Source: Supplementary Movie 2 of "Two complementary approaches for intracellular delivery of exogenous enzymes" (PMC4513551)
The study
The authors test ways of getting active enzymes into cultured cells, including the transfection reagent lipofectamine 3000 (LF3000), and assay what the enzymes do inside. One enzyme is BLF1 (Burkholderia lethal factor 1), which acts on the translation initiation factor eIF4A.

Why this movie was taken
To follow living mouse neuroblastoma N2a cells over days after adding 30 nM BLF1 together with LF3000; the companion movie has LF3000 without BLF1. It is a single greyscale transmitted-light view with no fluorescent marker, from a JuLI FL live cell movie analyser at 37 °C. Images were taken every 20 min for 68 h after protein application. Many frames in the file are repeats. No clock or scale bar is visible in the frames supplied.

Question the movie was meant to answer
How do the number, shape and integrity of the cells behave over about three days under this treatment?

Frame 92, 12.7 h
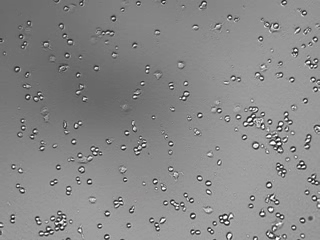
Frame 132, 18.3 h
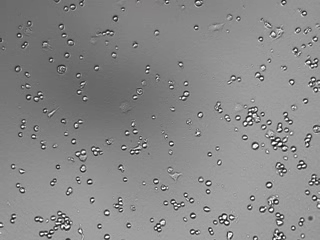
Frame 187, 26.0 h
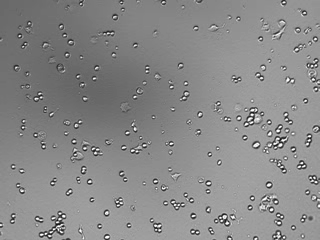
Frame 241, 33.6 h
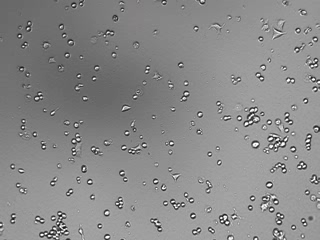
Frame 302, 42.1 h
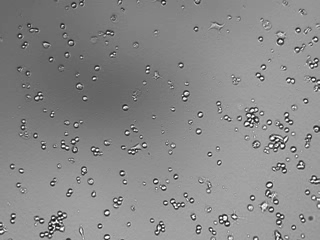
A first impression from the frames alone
Neighbouring cells fail one after another over about half a day, in a local pocket of injury. Seen: a refractile cell beside a close pair fades to a pale granular disc between about 21 and 23 h. The upper cell of the pair turns into a lobed, beaded body between 27 and 29 h, and a fourth cell just below goes pale in the same interval. The lower cell of the pair loses refractility between about 33.6 and 34.8 h. All stay as remnants to the end. Three equally sparse cells a short distance above remain refractile throughout. Inference: death here looks patchy in space and serial in time, not random. Possible causes are a locally deposited lipid-enzyme aggregate giving a shared dose, a toxic signal or released enzyme from the first dying cell, or common ancestry. Four cells can also line up by chance. It also complicates the idea that having neighbours is protective.

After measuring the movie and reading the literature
Four neighbouring cells fail in turn, by chance
Four neighbouring enzyme-treated tumour cells do lose their bright outline one after another over about half a day, but 54 of 114 scored cells in the same field do so too, and shuffling tests find no sign that neighbours fail together more than chance.

Two tests the claim needs come first. Clustering of losses in this movie was tested and came out against the claim. The same test in the LF3000-only movie could not be run, because cells there divide, move and crowd.

The sequence the first reader saw is real in 4 of 4 cells. Cell A fades to a granular disc at about 20-24 h, B collapses to a beaded body at 27-28 h, D goes pale at about 29 h and C at about 34 h. All stay as remnants and stop moving. No drift, focus or brightness change accounts for it.

The pocket is less distinct than described. A fifth cell beside D fades over the same hours. Two other near neighbours outlast the group, to about 43 and 58 h. One of the three 'survivors' above is a pale body as still as the remnants. A drifted in at about 3-6 h, and D was a flat, separate cell until about 15 h.

To judge chance, I scored 114 mostly isolated cells by eye. Of these, 54 lose refractility during the movie. With losses that common, pockets are expected: shuffling fates gives at least one comparable foursome in 44% of trials and a comparable window in 27%, and one of each was seen. Pairs at all distances up to 45 pixels fail within 7 h of each other no more often than chance (p = 0.20 to 0.59).

My first scoring did show an excess among cells closer than 12 pixels, 9 pairs against 2.7 expected. Re-viewing those pairs at finer steps showed several were mis-scored: one cell stayed bright, one body was pale from the start, a clump stayed bright to the end, and some pairs failed about 10 h apart. Corrected, it is 4 pairs against 2.4 (p = 0.20), two of them within the pocket itself; without the pocket it is 2 against 1.7. A weak effect cannot be excluded with so few contact pairs and unblinded scoring.

Seen: loss of refractility and its timing. Untested: that it is death, and any cause (shared dose, bystander signal, ancestry). The source reports growth arrest with no apparent loss of integrity, and neither its passages read nor Figures 1, 3 and 5 give single-cell timing in N2a. The nearest paper opened shows BLF1 killing some neuroblastoma lines, without spatial analysis. I conclude: observation confirmed; patchy, serial death not supported.

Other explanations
1. Shared local dose from a lipid-enzyme deposit. For: uptake is punctate in Fig. 5C. Against: no deposit visible; no clustering at any distance; A and D had different histories. Cause untested. About 5%.
2. Bystander killing by the first failing cell. For: A, B, then C follows adjacency. Against: D fails before C though farther away; F and G last far longer; no contact excess. About 4%.
3. Common ancestry. For: B and C sit together from early on. Against: A drifted in, D was separate; ancestry before the movie cannot be seen. About 5%.
4. Imaging artefact. Against: flat brightness, sharpness and drift, and unchanged cells in the same crops. About 1%.

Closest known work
PMC6071135 (opened, passages; nearest): LF3000-delivered BLF1 triggers caspase 3/7 and apoptosis in MYCN-amplified human neuroblastoma lines and is cytostatic in others. Same enzyme and carrier; no spatial or serial analysis in the passages read.
PMC6303304 (opened, passages): sister cells' time-to-death strongly correlated under vincristine; different cells and drug.
PMC4513551 (source, opened): same movie; growth arrest only.
PMC11639682 (abstract only): ferroptosis trigger waves over at least 5 mm at about 5.5 um/min; nothing like that here.
PMC13440254 (abstract only): review of ferroptosis propagation.
Left as new: nothing about clustering; only the unreported count of cells losing refractility, which is outside the assigned claim.

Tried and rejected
A contact-range excess (9 v 2.7 pairs, p = 0.0003) was first taken as real; hourly re-viewing and rescoring removed it (4 v 2.4, p = 0.20). Automated loss calling mixed losses with moving or clustered cells; used only to find and refine times. Contrast traces in a check used centres about 3 px too low for A-D and are not relied on for these. One cell was counted twice in a check and removed in a check. The 32-38 h peak was tested as a focus or brightness jump: none; part of its height may reflect coarse scoring columns. The control movie could not be scored the same way.

